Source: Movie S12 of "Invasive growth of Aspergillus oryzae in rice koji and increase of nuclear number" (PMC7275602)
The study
The authors image the mould Aspergillus oryzae, with GFP-tagged nuclei, in steamed rice of different varieties and polishing rates, compare its gene expression, and examine its nuclei and their division in hyphae, with other filamentous fungi for comparison.

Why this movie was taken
It is a comparison movie of another model fungus, Neurospora crassa (strain N22813A, used to monitor nuclei). It is a single panel showing living hyphae by fluorescence microscopy. Green is the EGFP channel (nuclei); the exact tag is not stated in the text. Red is probably the transmitted-light DIC channel, judging from the label, and is not a second marker. No treatment is mentioned. The printed clock gives separate EGFP and DIC times, running from 0 to about 16 min 41 s over 101 frames, so about 10 s per frame. Scale bar 50 µm.

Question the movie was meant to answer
How are nuclei distributed in N. crassa hyphae, how do they move over time, and can any nuclear division be seen and timed?

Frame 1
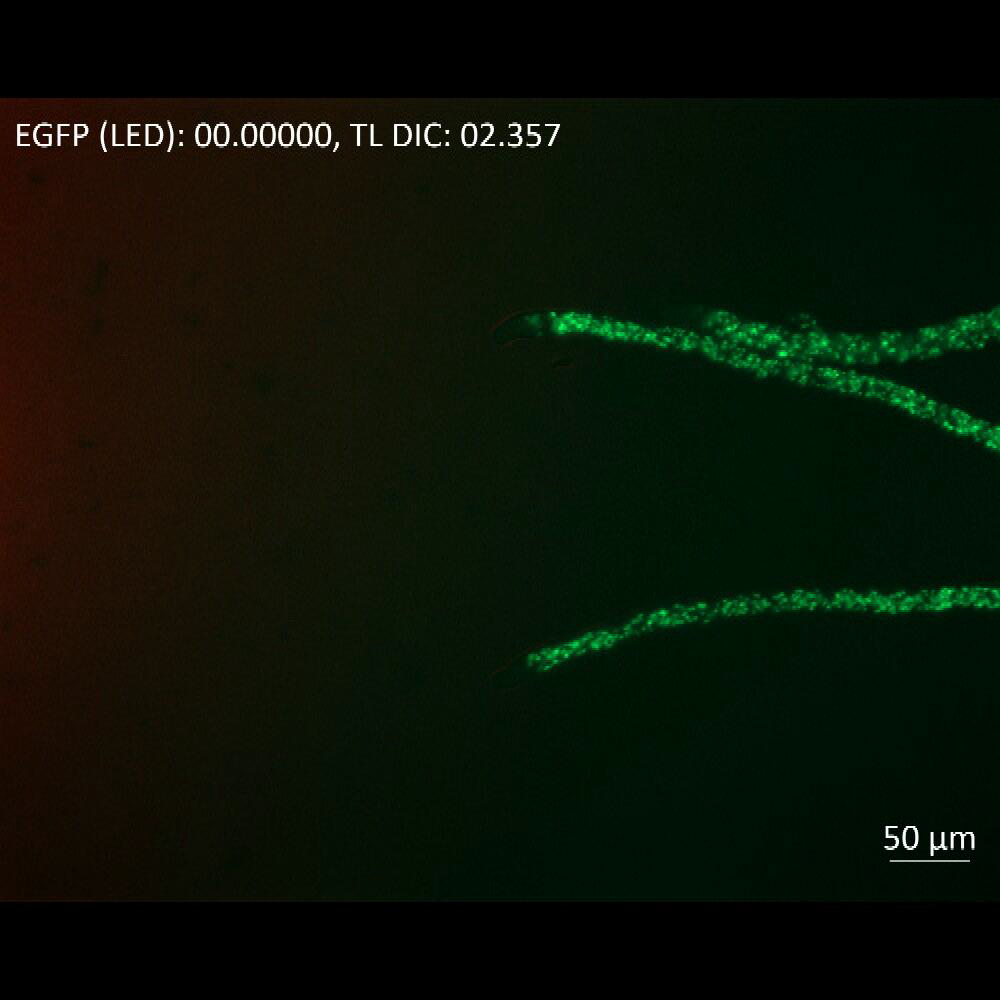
These are the leading hyphae of a *Neurospora crassa* colony, each a tube of shared cytoplasm holding a great many nuclei, marked here by EGFP. In this fungus, vesicles gather at the tip in a Spitzenkörper and build new wall there, while turgor and cytoplasm flowing in through perforated septa keep the tip supplied. Known work shows that nuclei ride this bulk flow and are also moved by dynein and dynactin (reviewed in PMC10411585). Their divisions are largely asynchronous, so a hypha need not show one coordinated mitotic wave.

At the start, nuclei pack the hyphae across most of their width, roughly 10 to 20 µm, with too many to count singly at this magnification. In two hyphae the apex is plain: the nuclei stop about 20 to 35 µm behind it, and its faint DIC outline continues ahead of them. In *Neurospora* the first nuclei usually lie about 12 µm behind the tip (PMC5133687), so these zones are long, and they are probably reserved for secretory traffic. The nuclei of a third, broader hypha also end in view, beside the upper one, but its apex cannot be made out yet. A small cluster of nuclei at its flank may mark a young branch.

The movie will test whether nuclei keep pace with the tips, how they move, and whether any division can be resolved at 10 s intervals. One frame cannot yet show growth or flow.

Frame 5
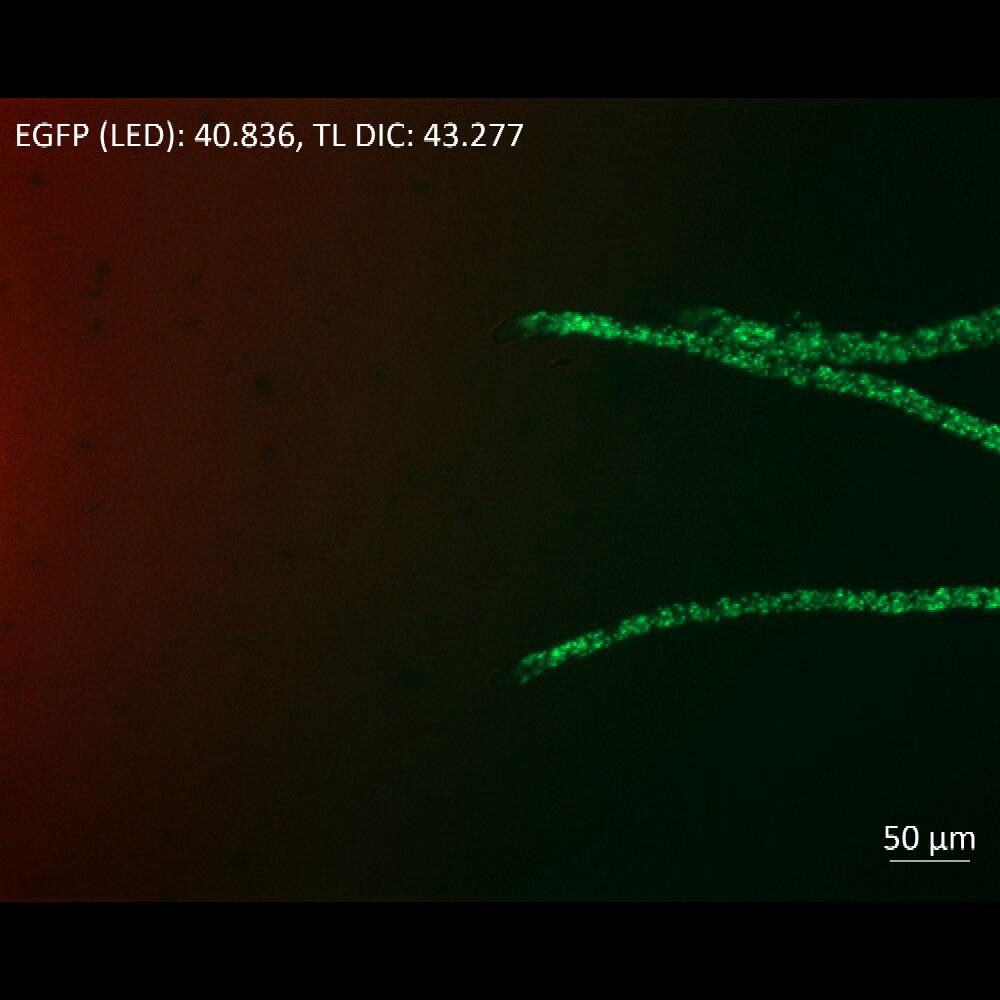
Nuclei are still creeping forward into the apical zones while the tips themselves hardly advance, so the nucleus-free compartments are shrinking. In both hyphae with a clear apex, the leading EGFP-marked nuclei gain roughly 4 to 11 µm in about 41 s (around 0.1 to 0.3 µm/s), yet the faint DIC outline of each apex moves only 2 to 3 µm. The packed column behind them is slow too, near 0.1 to 0.2 µm/s. The earlier note's link between this zone and fast growth therefore needs qualifying, because these tips are not growing fast now; the zones may be left over from faster growth just before.

Healthy *Neurospora* leading hyphae extend at tenths of a µm per second, so extension has probably stalled, perhaps from mounting or illumination stress. Nuclei would then be carried on by residual cytoplasmic flow or microtubule motors. The third hypha is in the same state: a blunt apex now shows faintly ahead of its nuclei and does not advance, while its dim leading nuclei spread forward, partly out of focus.

Individual nuclei cannot be followed in this crowd, and no division is resolved.

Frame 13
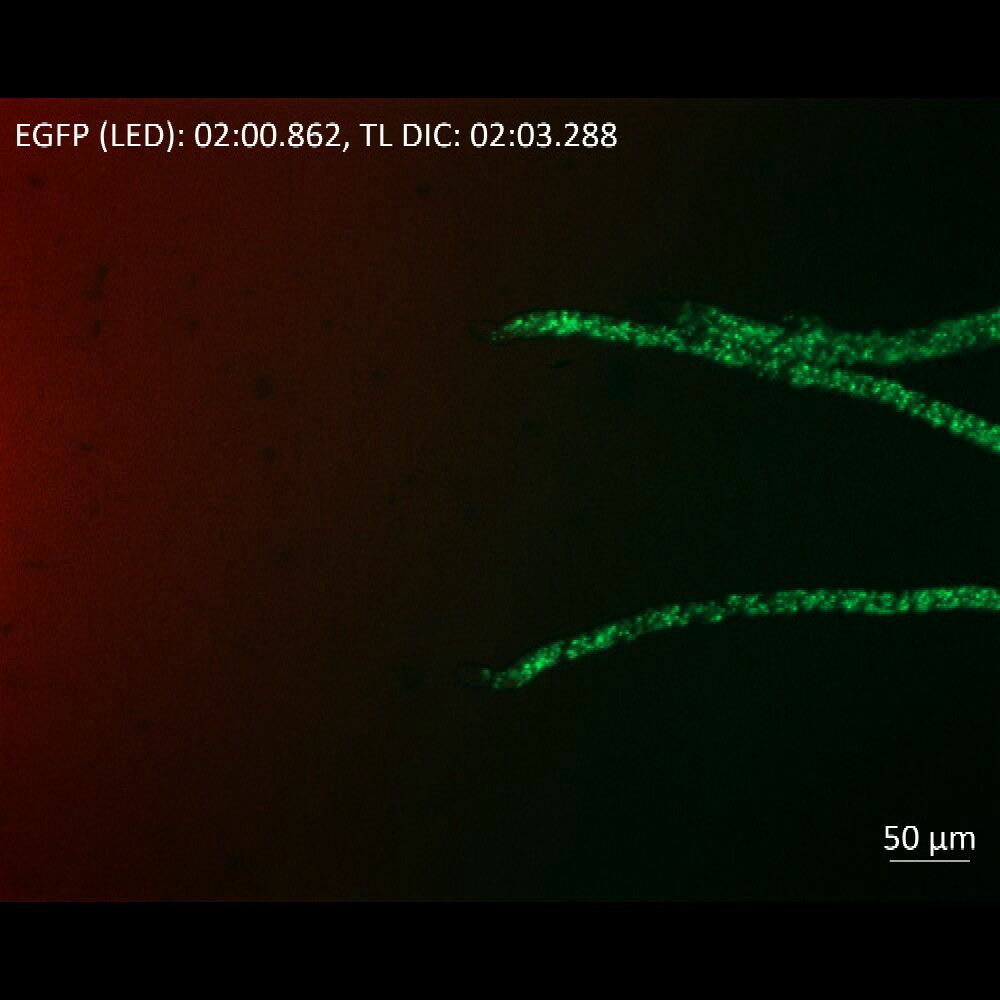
The tips are now extending, and the nuclei are advancing with them. Over 80 s the faint DIC outline of the upper apex moves forward roughly 13 µm and the lower one nearly 20 µm, about 0.15 to 0.25 µm/s. The EGFP-marked nuclear fronts advance at similar rates, so each nucleus-free apex stays roughly 12 to 15 µm long instead of closing. The earlier suggestion of stalled tips therefore does not hold for this interval; growth is modest and perhaps recovering.

This matched advance fits turgor-driven bulk flow filling the new tube, with microtubules and motors probably helping to hold nuclei back from the secretory apex. The lower apex also turns slightly, and the leading nuclei follow the bend, as expected if its vesicle supply centre has shifted.

Behind that tip, small nucleus-poor gaps interrupt the column, possibly where vacuoles or other organelles exclude nuclei. No division or synchronous mitotic wave is resolved.

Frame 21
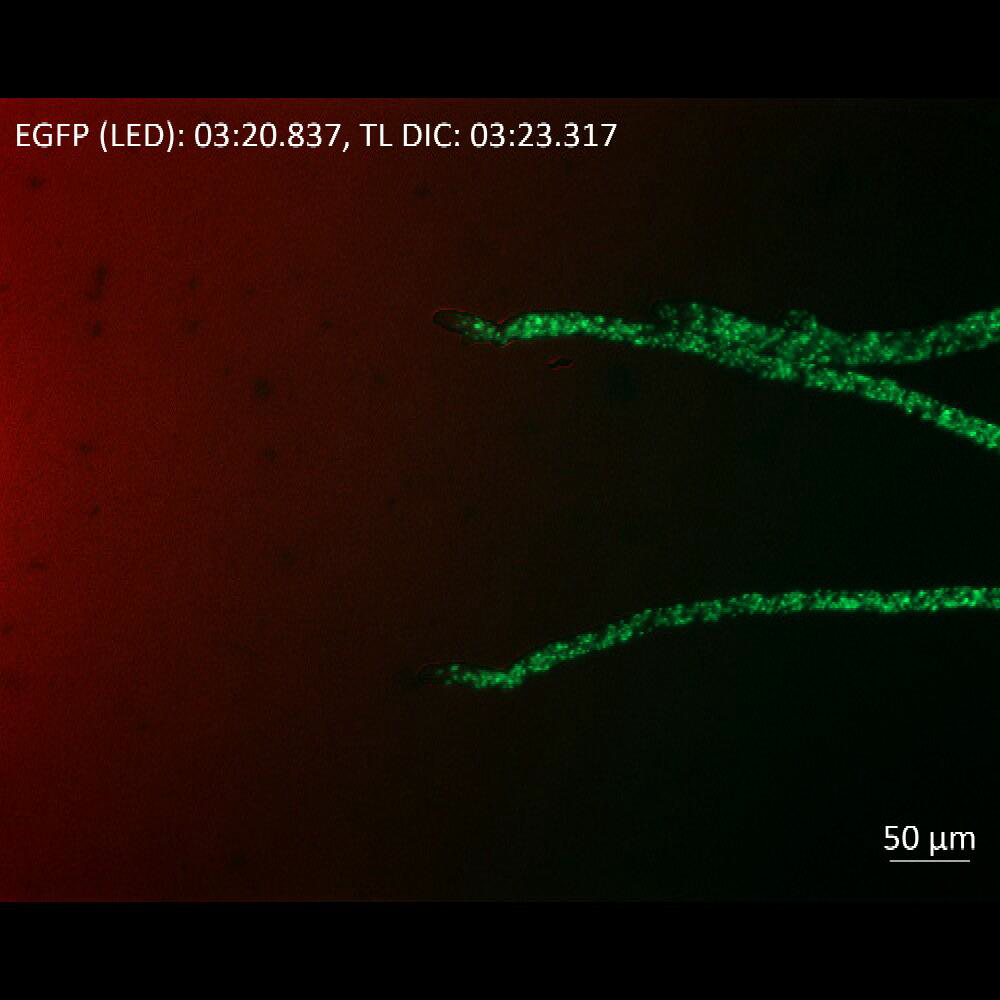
Both tips are now growing steadily and slightly faster, each adding 22 to 25 µm of tube in 80 s (roughly 0.3 µm/s). The EGFP-marked nuclei follow at a matching rate, and the whole column behind them now flows tipward at 0.25 to 0.35 µm/s. The first scattered nuclei lie about 10 to 12 µm from each apex and the column thickens behind them, as expected if flow carries nuclei forward while the apical cytoskeleton and vesicle traffic probably keep them out of the tip.

Each hypha has a kink that stays in place while the apex moves away, showing that extension is confined to the tip and the older wall is fixed. The upper kink lies close to where that apex paused early on, so the hypha probably stalled, re-formed its Spitzenkörper and resumed on a new heading. At about 03:10 to 03:20 a tiny spur also appears on its flank, only about 20 µm behind the apex, and may be a bud starting.

The third hypha's leading nuclei gain about 15 µm while its blunt apex stays put, and its flank cluster now fills a rounded bulge, strengthening the case for a young branch. No division is resolved.

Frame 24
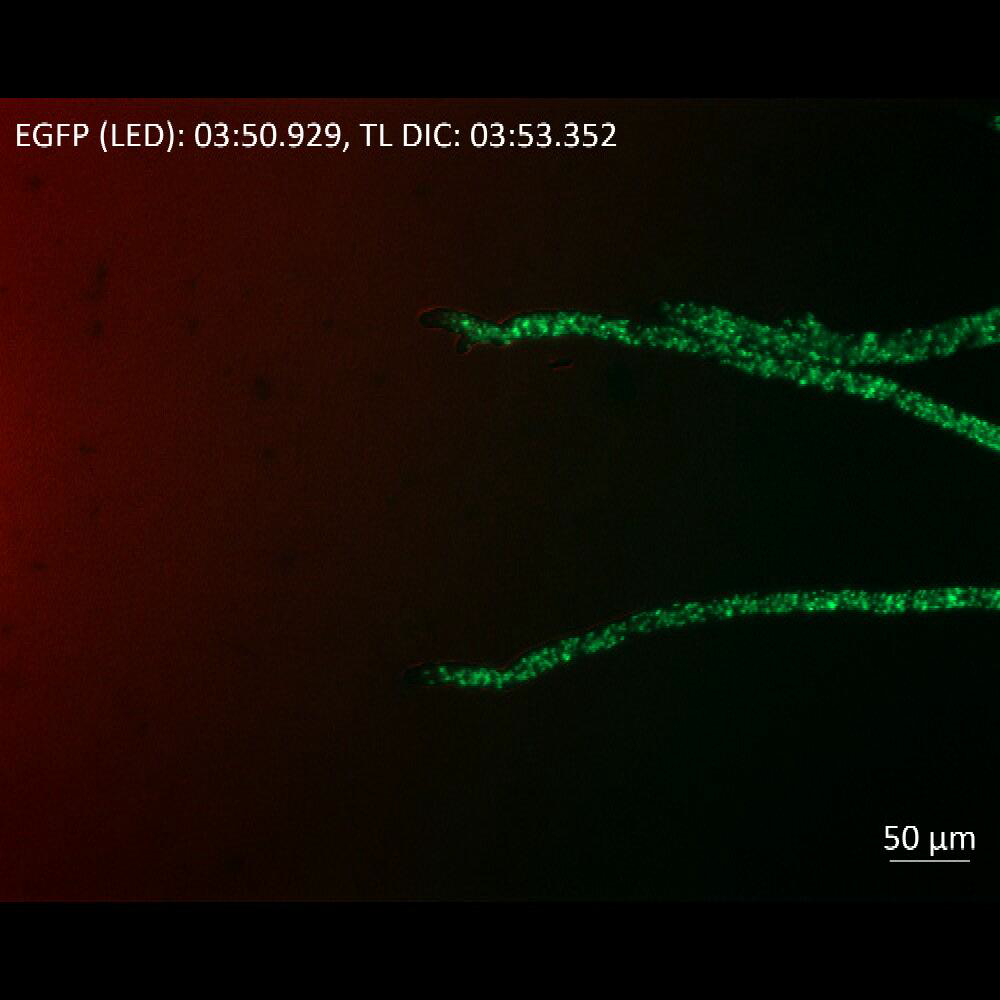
The upper hypha is branching. The tiny spur on its flank, barely visible at 03:20, becomes a clear bud by 03:30 to 03:40 and stands roughly 6 to 9 µm proud by 03:50. The bud is still essentially free of EGFP-marked nuclei, although nuclei crowd the parent tube beside it. Wall building therefore precedes nuclear entry here, as expected if vesicles gather at a new site and turgor pushes the wall out before flow carries nuclei in.

The bud lies only about 30 µm behind the apex, in tube laid down since the early pause. On agar *Neurospora* branches mostly from the side, but when a tip loses its Spitzenkörper and slows, it can rebuild two growth centres and fork near the apex (PMC6613077). The early stall may have led to something similar, though the movie does not show vesicles. The parent apex still gains about 7 µm in 30 s and the lower tip about 9 µm (0.25 to 0.3 µm/s), so the bud has not strongly slowed its parent.

The third hypha's nuclear front and flank bulge barely change, leaving a branch there unconfirmed. Nuclei of another hypha probably enter at the field's colony-side edge. No division is resolved.

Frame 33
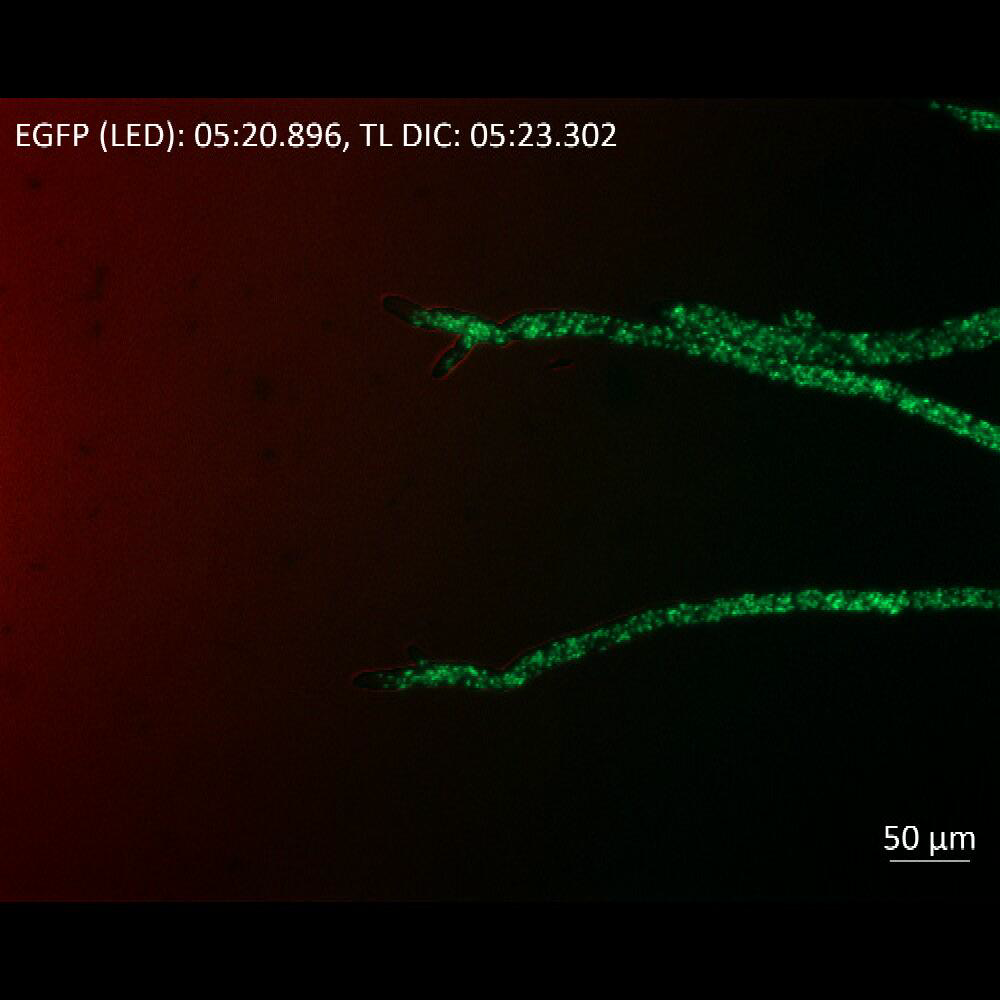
The upper hypha's bud has become a true branch, extending about 21 µm in 90 s (0.24 µm/s), nearly as fast as its parent. EGFP-marked nuclei are clear inside it by about 04:40, yet its own tip stays nucleus-free, so the branch has probably set up its own vesicle supply and draws nuclei in by bulk flow. The parent apex still adds about 26 µm while veering away from the branch.

The lower hypha has now also budded. Its bud breaks the outline between 04:10 and 04:30, about 25 µm behind the apex, roughly a minute after the upper one. By 05:20 it is some 13 µm long and lies 42 µm behind the advancing tip, in wall laid down around 03:20, after steady growth had resumed. My link to the early stall must therefore be loosened: a lasting surplus of vesicles, or a shared stress, fits better than a local scar.

About 310 to 320 µm behind each main apex, a thin nucleus-poor gap now stays in one place while nuclei flow past it, possibly a new septum. Nuclei of the colony-side hypha advance about 35 µm, confirming its entry. The third hypha's nuclear front barely moves. No division is resolved.

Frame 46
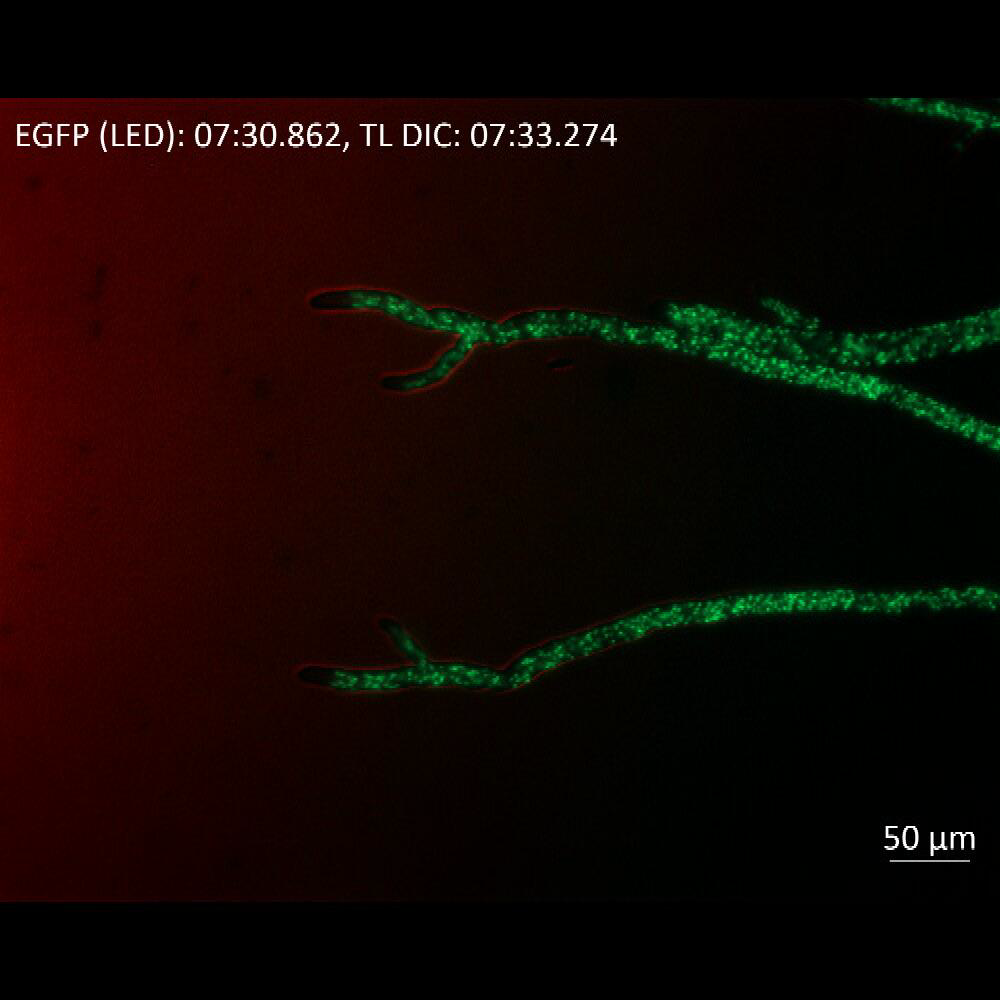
Both hyphae now grow through two tips each, and nuclei populate every new arm. The upper apex adds about 47 µm in 130 s (0.36 µm/s) and its branch about 34 µm. The lower apex adds about 35 µm, while its bud becomes a branch roughly 24 µm longer, with EGFP-marked nuclei entering from about 05:50. Each main tip keeps a nucleus-free apex of roughly 20 to 25 µm. The third hypha's flank cluster also elongates, confirming a branch, although its main nuclear front stays put, and the colony-side hypha starts a side branch of its own.

Farther back, now roughly 360 to 390 µm behind each main tip, the narrow nucleus-poor gap holds its place. A fixed gap suggests a septum, though no cross-wall is resolved; in other work septa form well behind the tip, at about 165 µm, and take some 12 minutes to finish (PMC4011870). Nuclei still pass it, so the pore would be open. The trunk columns flow tipward at 0.3 to 0.45 µm/s, in the lower hypha faster than its main apex, as expected if one trunk feeds two tips. A dense stretch of the lower column is carried tipward, and sparser nuclei follow it. No division is resolved.

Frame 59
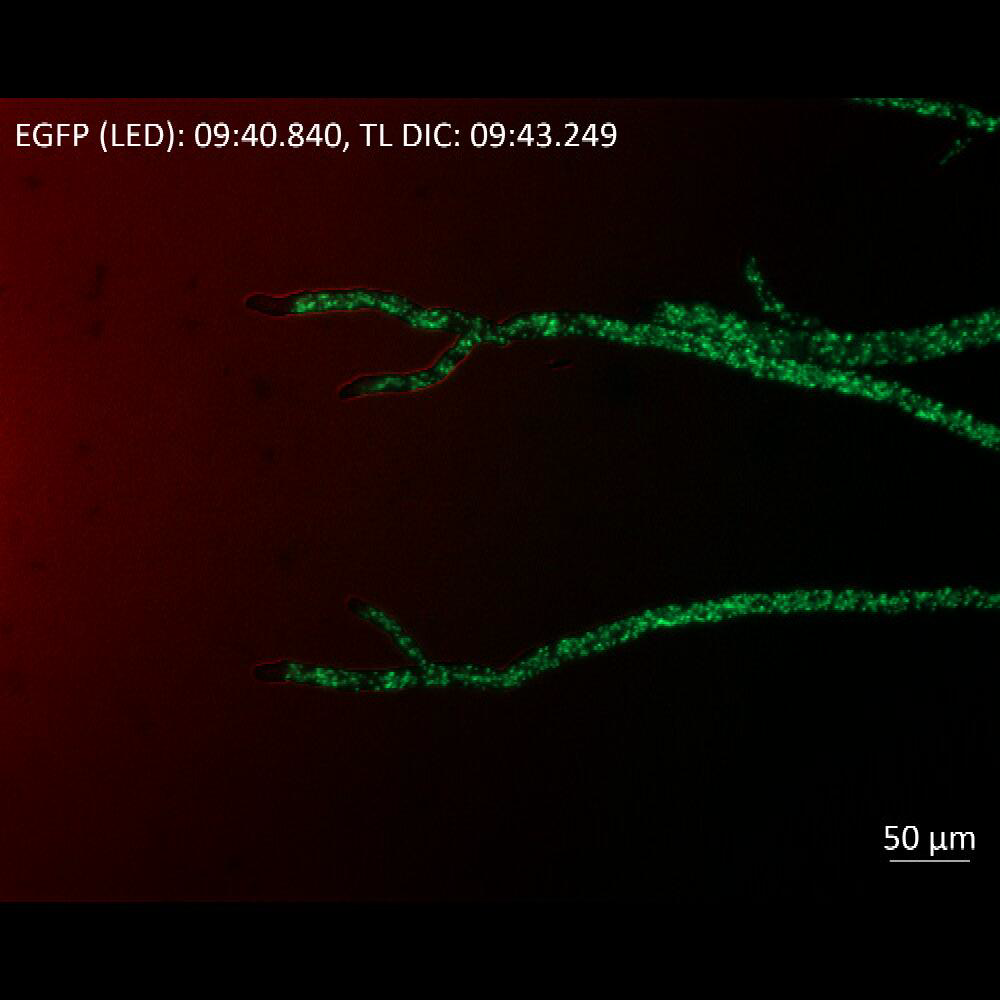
Both branched hyphae keep feeding two tips each, and all four tips slow a little. The upper apex gains about 40 µm in 130 s (0.3 µm/s) and its branch 26 µm; the lower apex gains about 28 µm and its branch 22 µm. Each hypha's summed extension still exceeds one tip's earlier 0.3 µm/s, so the arms probably share vesicles and cytoplasm, each at a modest cost. Nuclei follow into every arm, thinning and leaving gaps behind the lower apex and near the upper fork, as expected if flow spreads one supply over more tube.

The third hypha's branch is now a nucleus-lined tube, about 25 µm longer and angled away. In the parent, nuclei creep forward behind the branch (about 0.1 µm/s) but hardly move beyond it, so flow is probably being diverted into the branch. The colony-side hypha's side branch also lengthens and gains nuclei.

In the lower hypha, nuclei keep moving tipward through the suspected septum at 0.1 to 0.4 µm/s with no sign of backflow. The dense stretch travels on down the tube, and newly arriving nuclei refill the sparser part behind it. Patches of crowding are thus carried along with the stream. No division is resolved.

